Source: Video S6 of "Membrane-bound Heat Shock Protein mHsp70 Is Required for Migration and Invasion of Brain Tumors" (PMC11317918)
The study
The authors examine Hsp70 exposed on the surface of brain tumor cells (mHsp70) in patient samples, cell lines and animal models, and use Hsp70 inhibitors to test whether it has a role in cell movement.

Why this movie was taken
It is part of the tests of inhibitors on primary cells grown from patients' glioblastomas. It shows the TMS patient line on Matrigel with the Hsp70 inhibitor PES (1 µmol/L according to the figure legend for this experiment), which is directed at the substrate-binding domain. The label TMS_PES_MG_4 gives line, inhibitor and matrix; the final 4 is not explained, but may be the field number. Single panel: grey is transmitted light, which looks like phase contrast; blue is Hoechst 33342, marking nuclei. mHsp70 itself is not labelled here. The methods give one image every 15 min for 24 h with a 20× lens; the printed clock runs from 0:00 to about 23:46 (h:min). Scale bar 100 µm.

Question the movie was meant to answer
How do these cells behave and move over a day on Matrigel with PES present?

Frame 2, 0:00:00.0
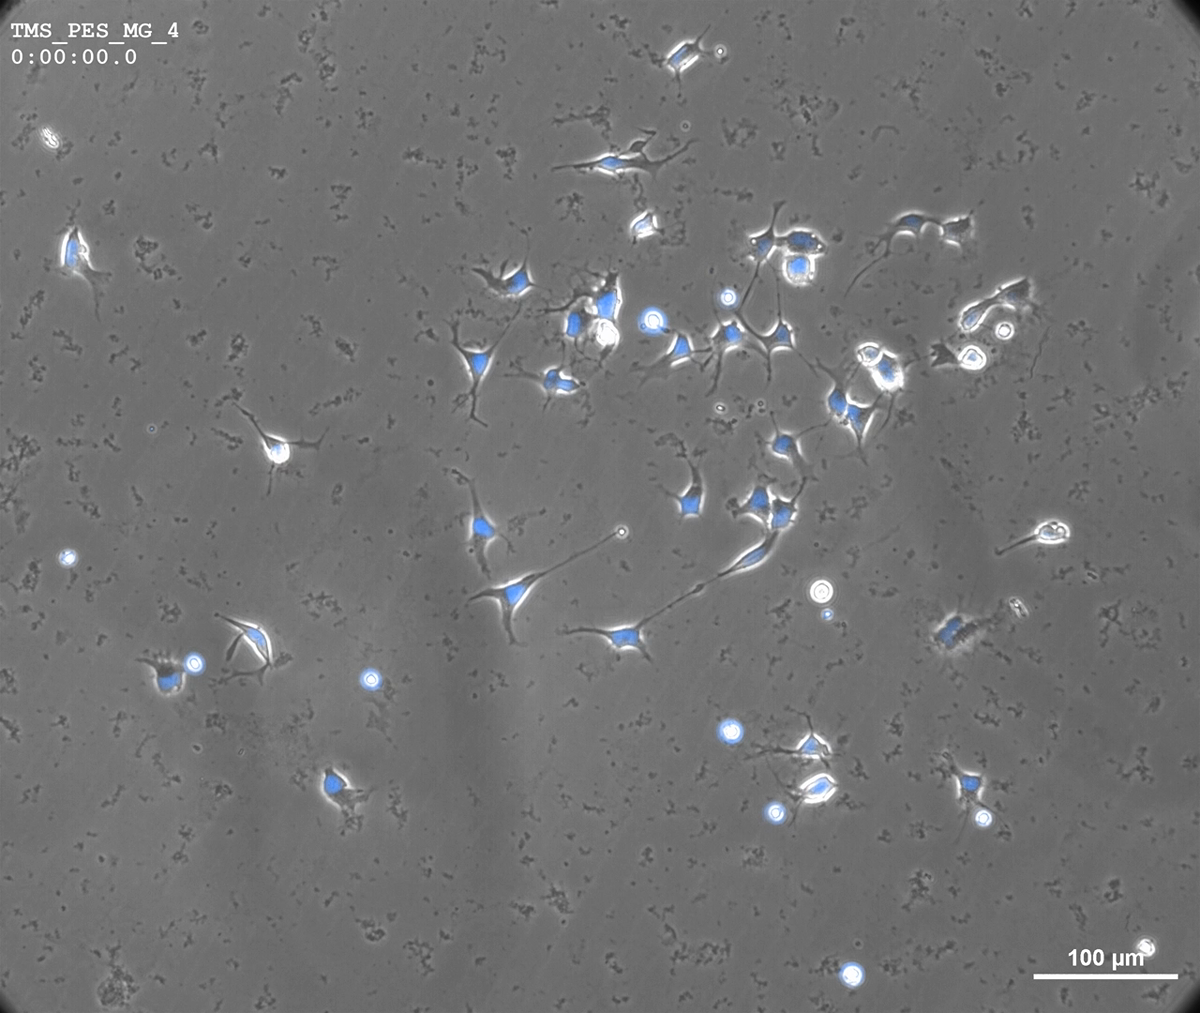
These are glioblastoma cells from one patient, plated on Matrigel, a laminin-rich basement-membrane extract that they grip mainly through integrins. Glioma cells generally migrate by extending actin- and microtubule-based processes, anchoring them, then using actomyosin to pull the nucleus and cell body forward and release the rear. Hsp70 is a chaperone that binds exposed stretches of client proteins; PES binds covalently to cysteines in its substrate-binding domain (PMC7948744), so it could disturb proteins needed for adhesion, cytoskeletal turnover or survival. The movie asks how the cells move with PES present, but it contains no untreated comparison and does not show mHsp70.

At the start, most cells are attached and already polarised: compact bodies holding a Hoechst-marked nucleus bear two to four tapering processes, the longest about 70-75 µm. Many sit in a loose central group, where processes reach neighbours and one slender strand joins two cells, while others stand alone. This shape suits process-led migration, though a single frame cannot show movement. A minority are round and phase-bright, several Hoechst-positive; they may be poorly attached, dying or, for some, entering mitosis, and Hoechst alone cannot separate these. The dark patches between cells are probably texture or aggregates in the matrix.

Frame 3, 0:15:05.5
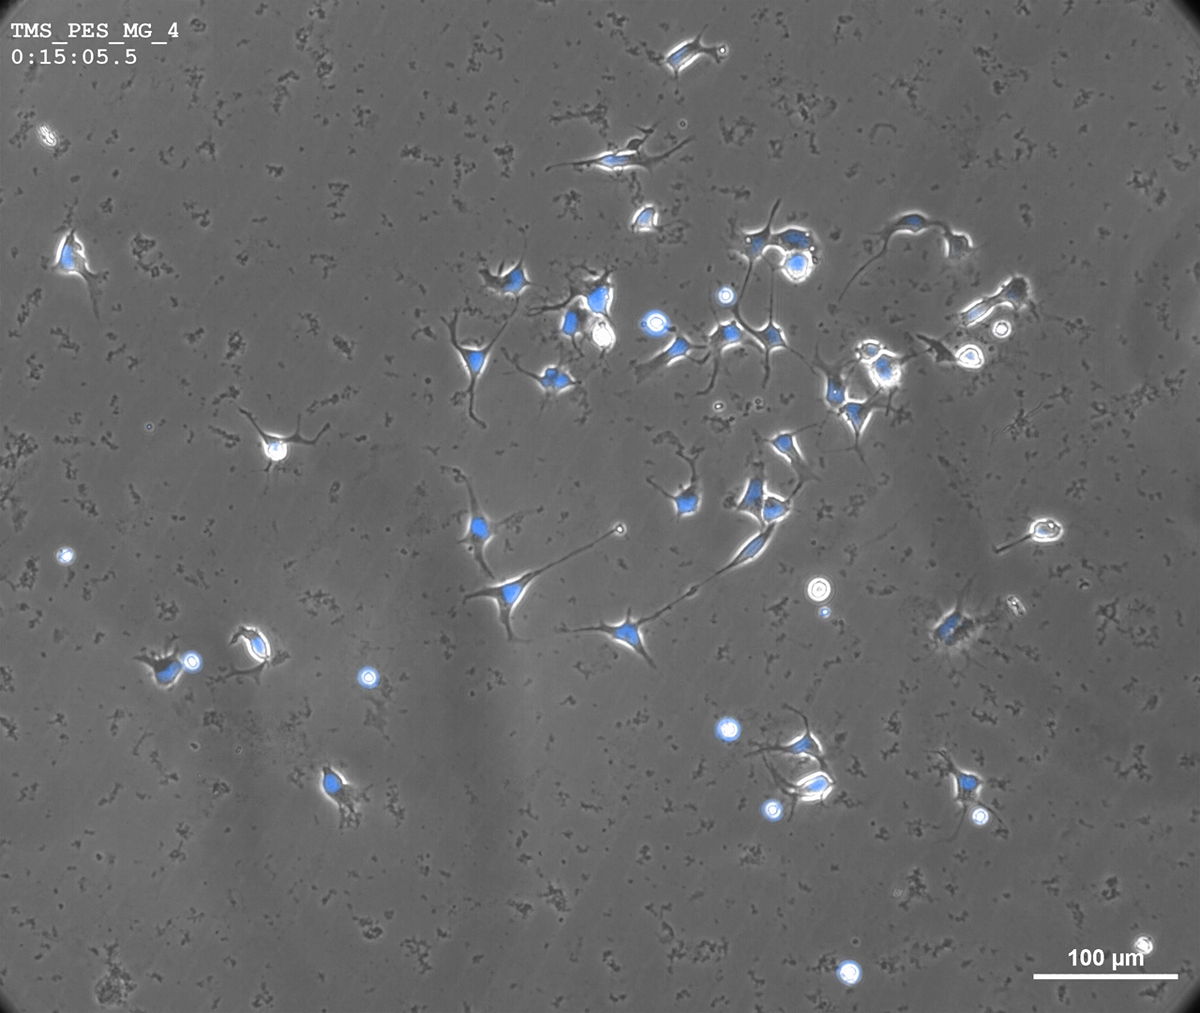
The cells are actively remodelling their processes while most nuclei hardly move, so the motile machinery is still working with PES present. In the lower part of the central group, one cell has pushed out a new side process of roughly 20 µm, probably by actin-driven protrusion. The cell attached to a phase-bright body near the right edge of the group has lengthened its process toward a neighbour. At the lower left, by contrast, a lone cell has pulled in its long process and become more compact, as expected if adhesions let go and actomyosin contracts.

Most nuclei shift by only a few micrometres, part of it a drift shared by the whole field. This looks like probing of the matrix, with little net migration yet, although 15 minutes is too short to judge speed. The slender strand between two cells persists, and the isolated round, Hoechst-positive bodies neither spread nor divide, which makes poor attachment or death somewhat more likely for them.

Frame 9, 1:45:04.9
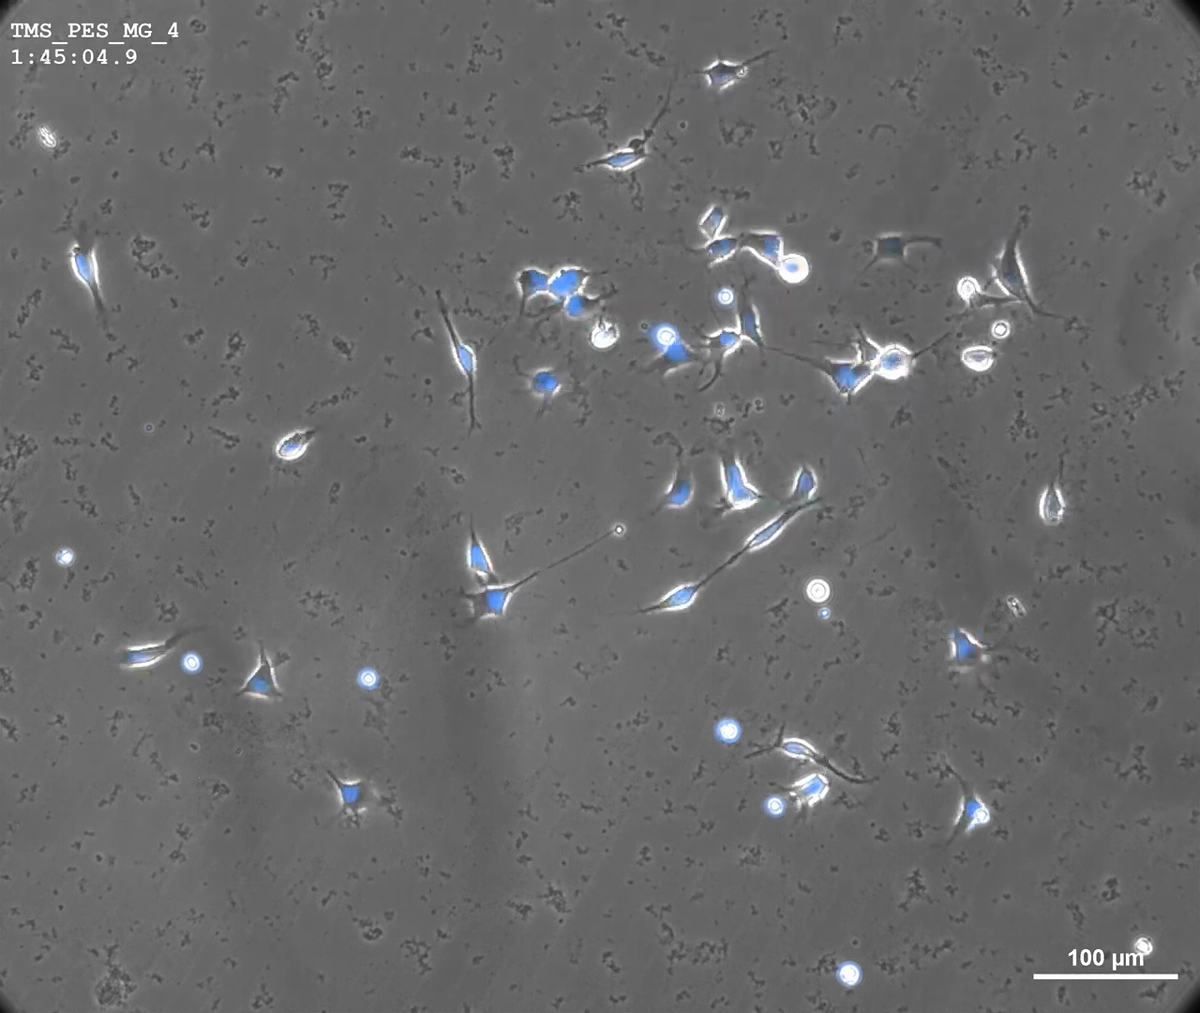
The cells have moved from probing to real translocation: several use a process as a track, pull the nucleus along it and release the others. The cell at the lower end of the slender strand withdraws its side processes, becomes a spindle and shifts its nucleus about 45 µm toward its neighbour as the link shortens. That is roughly 30 µm/h, consistent with actomyosin pulling against an adhesion that holds. Immobile round bodies barely shift, so this is not stage drift, and the earlier impression of little net migration applied only to the first minutes.

Rounding can be a migratory phase here. A compact cell at the top of the group rounds up, sends a process sideways, then moves nearly 50 µm to meet neighbours. Two adjacent lower cells slide over one another by 0:30, round up as a single bright body from 0:45, then flatten while still overlapping. Their two nuclei were already separate at the start, so this is contact and contraction of two cells, with no sign of division. The isolated round, Hoechst-positive bodies stay put, strengthening the case that they are dead or unattached. Contacts are temporary: upper-right partners separate, while three cells on the group's left side draw together.

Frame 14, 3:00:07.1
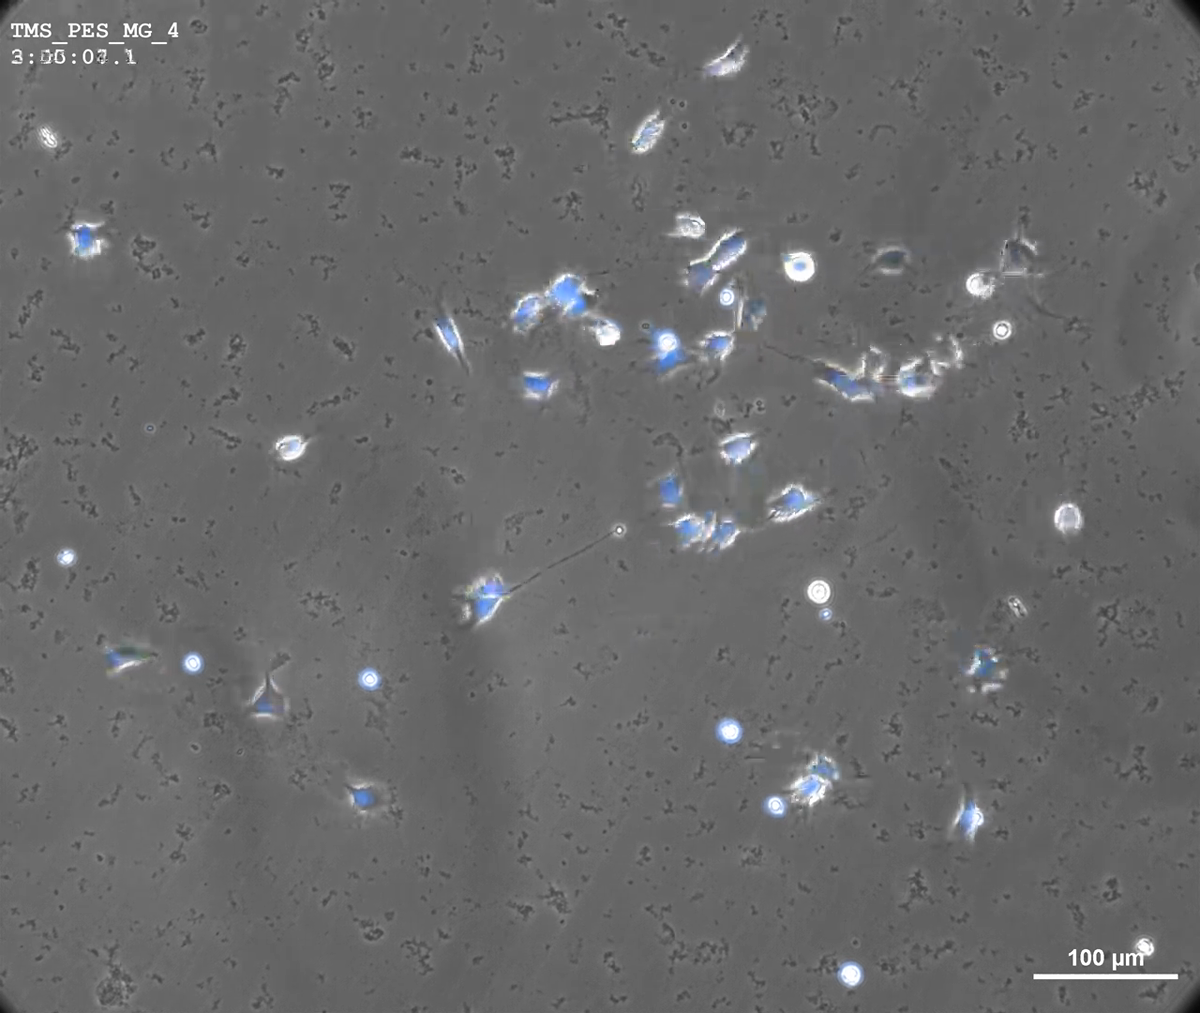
Several cells now pull in their processes, shifting from protrusion toward contraction or lost adhesion. The clearest cases stand alone: the long spindle left of the group shortens step by step to about half its length, and the far upper-left cell is compact by 2:30. Their bodies change shape as well as their fine tips, so these retractions are real. How many other cells take part is uncertain, because video compression from about 2:15 erases thin, low-contrast processes and leaves quiet areas unrefreshed. PES disturbing adhesion or cytoskeletal proteins, light stress on Hoechst-stained cells or a change in the medium could each contribute; a shared cause is not established.

Compact cells still move and often end in contact. The lower strand cell loses its link and travels roughly 50 µm to meet a cell that has just left its overlapping partner. The strand's upper cell draws against its neighbour, and two lower cells that lay side by side contract into one compact mass. Left of the group, the upper cell of a pair slides onto the cell bearing the long thin process. So rounding here may be more than the passing migratory phase I suggested. Most nuclei appear intact, so widespread death is not shown.

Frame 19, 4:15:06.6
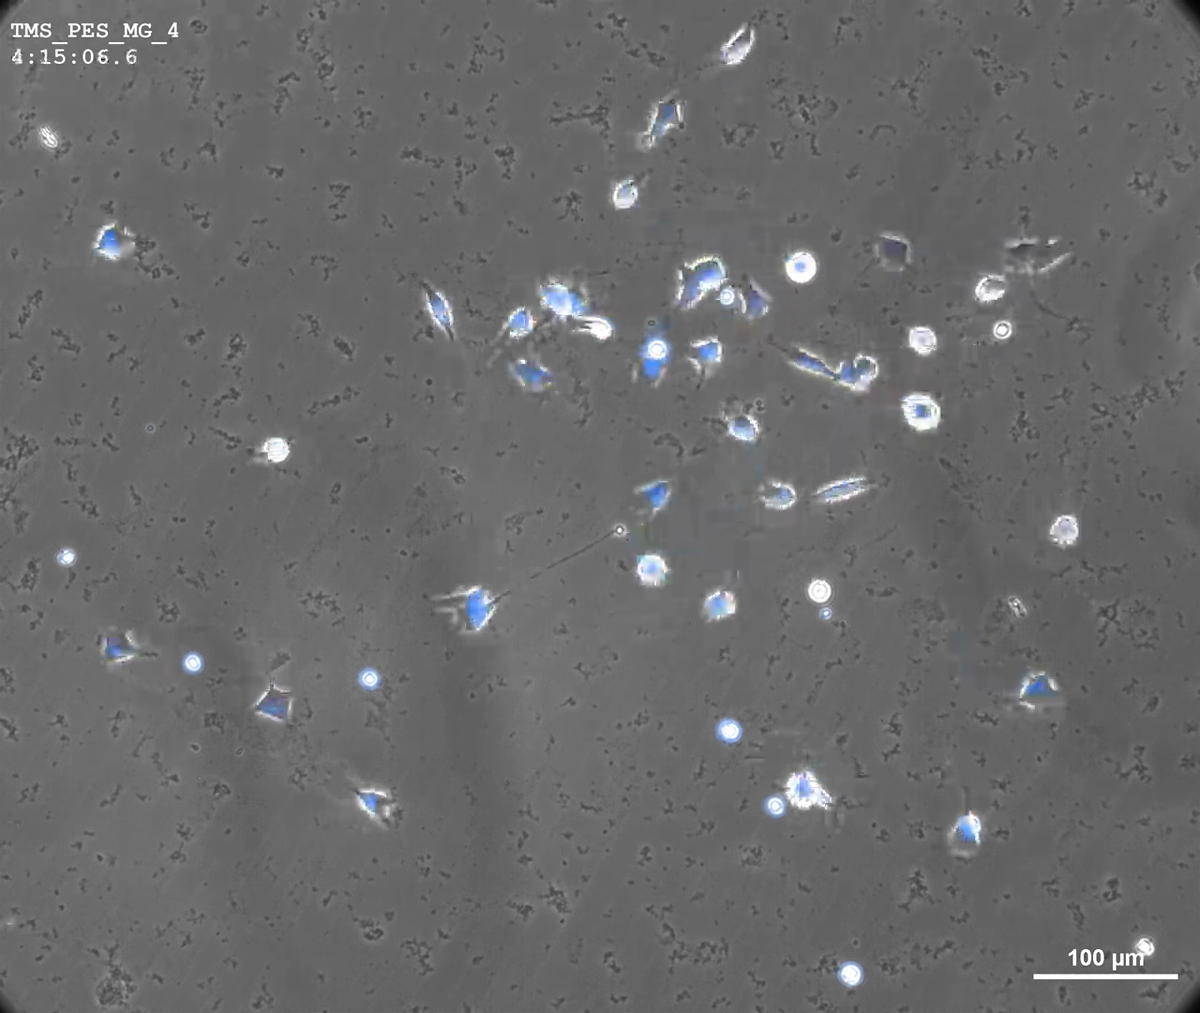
Compact shape has not stopped these cells: they disperse as short, rounded migrants, separating from partners, although fine links could be lost in the compressed picture. The touching pair at the lower end of the group parts within the first 15 minutes, then each cell ends about 40-50 µm away and rounds. The top cell travels roughly 50 µm away from the group as a small body, and a lone lower-right cell covers about 40 µm. At 30-40 µm/h this matches the earlier spindle-cell speed, probably because weaker or short-lived adhesions still give actomyosin enough grip.

The strand's former upper cell and the neighbour it had drawn against elongate together and come apart again. Both were visible before they overlapped, so this is separation, not division.

Retraction is not progressing uniformly: one spindle on the right lengthens, and the overlapping pair left of the group adds short protrusions on the side away from the thin process. Two others become round and bright, one with a clear Hoechst-marked nucleus; mitosis, detachment or early death remain possible. The long-immobile round bodies still do not move.

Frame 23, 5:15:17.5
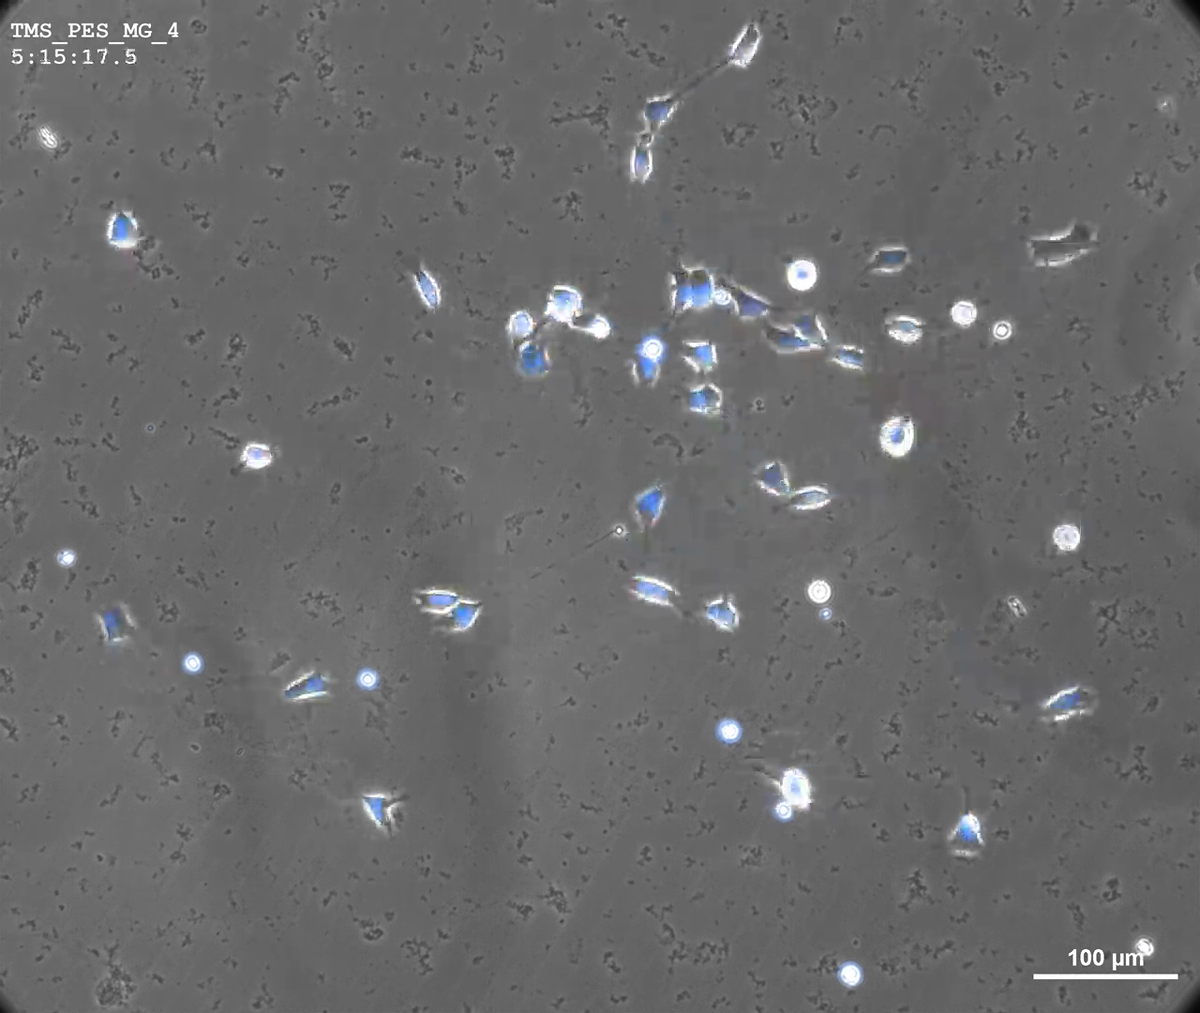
The cells are re-spreading and making contacts again, so rounding is at least partly reversible and not a steady slide toward detachment. Two round cells at the lower end of the group flatten, one becoming a spindle within about 30 min, and a round cell on the right flattens too. New adhesions and cytoskeletal rebuilding probably drive this; the drug is not known to have worn off.

Movement continues at roughly 20-35 µm/h. At the top, a compact cell elongates and moves about 25 µm to join a neighbour, which a process already links to the topmost cell, forming a chain of three; the frames do not settle which of the two grew that process. Two separated lower cells also touch again.

The pair left of the group, which slid together before 3:00, lies side by side again as two nucleated bodies; both cells were visible before, so neither is a daughter. Its long thin process looks fainter, but compression barely refreshes that area, so when it was released cannot be told. Neither recently rounded bright cell has divided: one stays put, the other shifts about 25 µm, arguing against early death for the latter.

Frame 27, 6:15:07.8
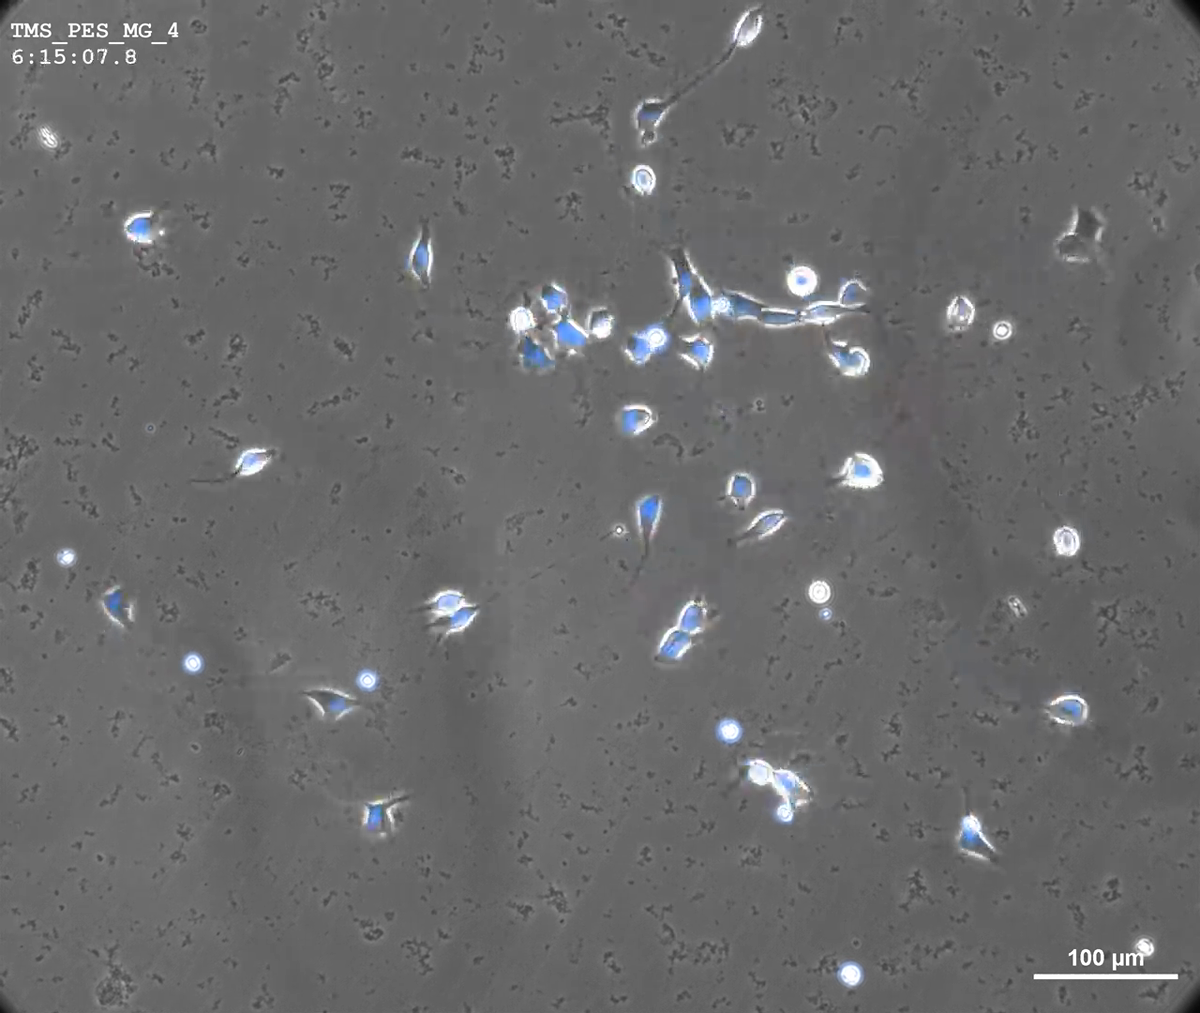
The cells keep re-spreading and now gather into chains and pairs, so rounding with PES present still looks reversible. On the right of the group, spread cells align end to end into a chain about 130 µm long as another cell moves in; adhesion between them or shared contact guidance could hold this arrangement. Two lower cells meet within 15 minutes, then stay together while the pair turns.

Other contacts fail: at the top, the lowest cell briefly overlaps its neighbour, then backs away and rounds. Single cells remain motile, one covering roughly 50 µm in the hour, and a bright rounded cell elongates, moves about 35 µm and rounds again.

A nearly stationary round cell on the right extends a thin process toward the group for at least 15 minutes, then withdraws it, so immobility alone does not mean death. Low in the field, a bright compact body resolves into two. It formed when two separate cells drew together between 2:30 and 3:15, so the cells are parting again and no division is needed.

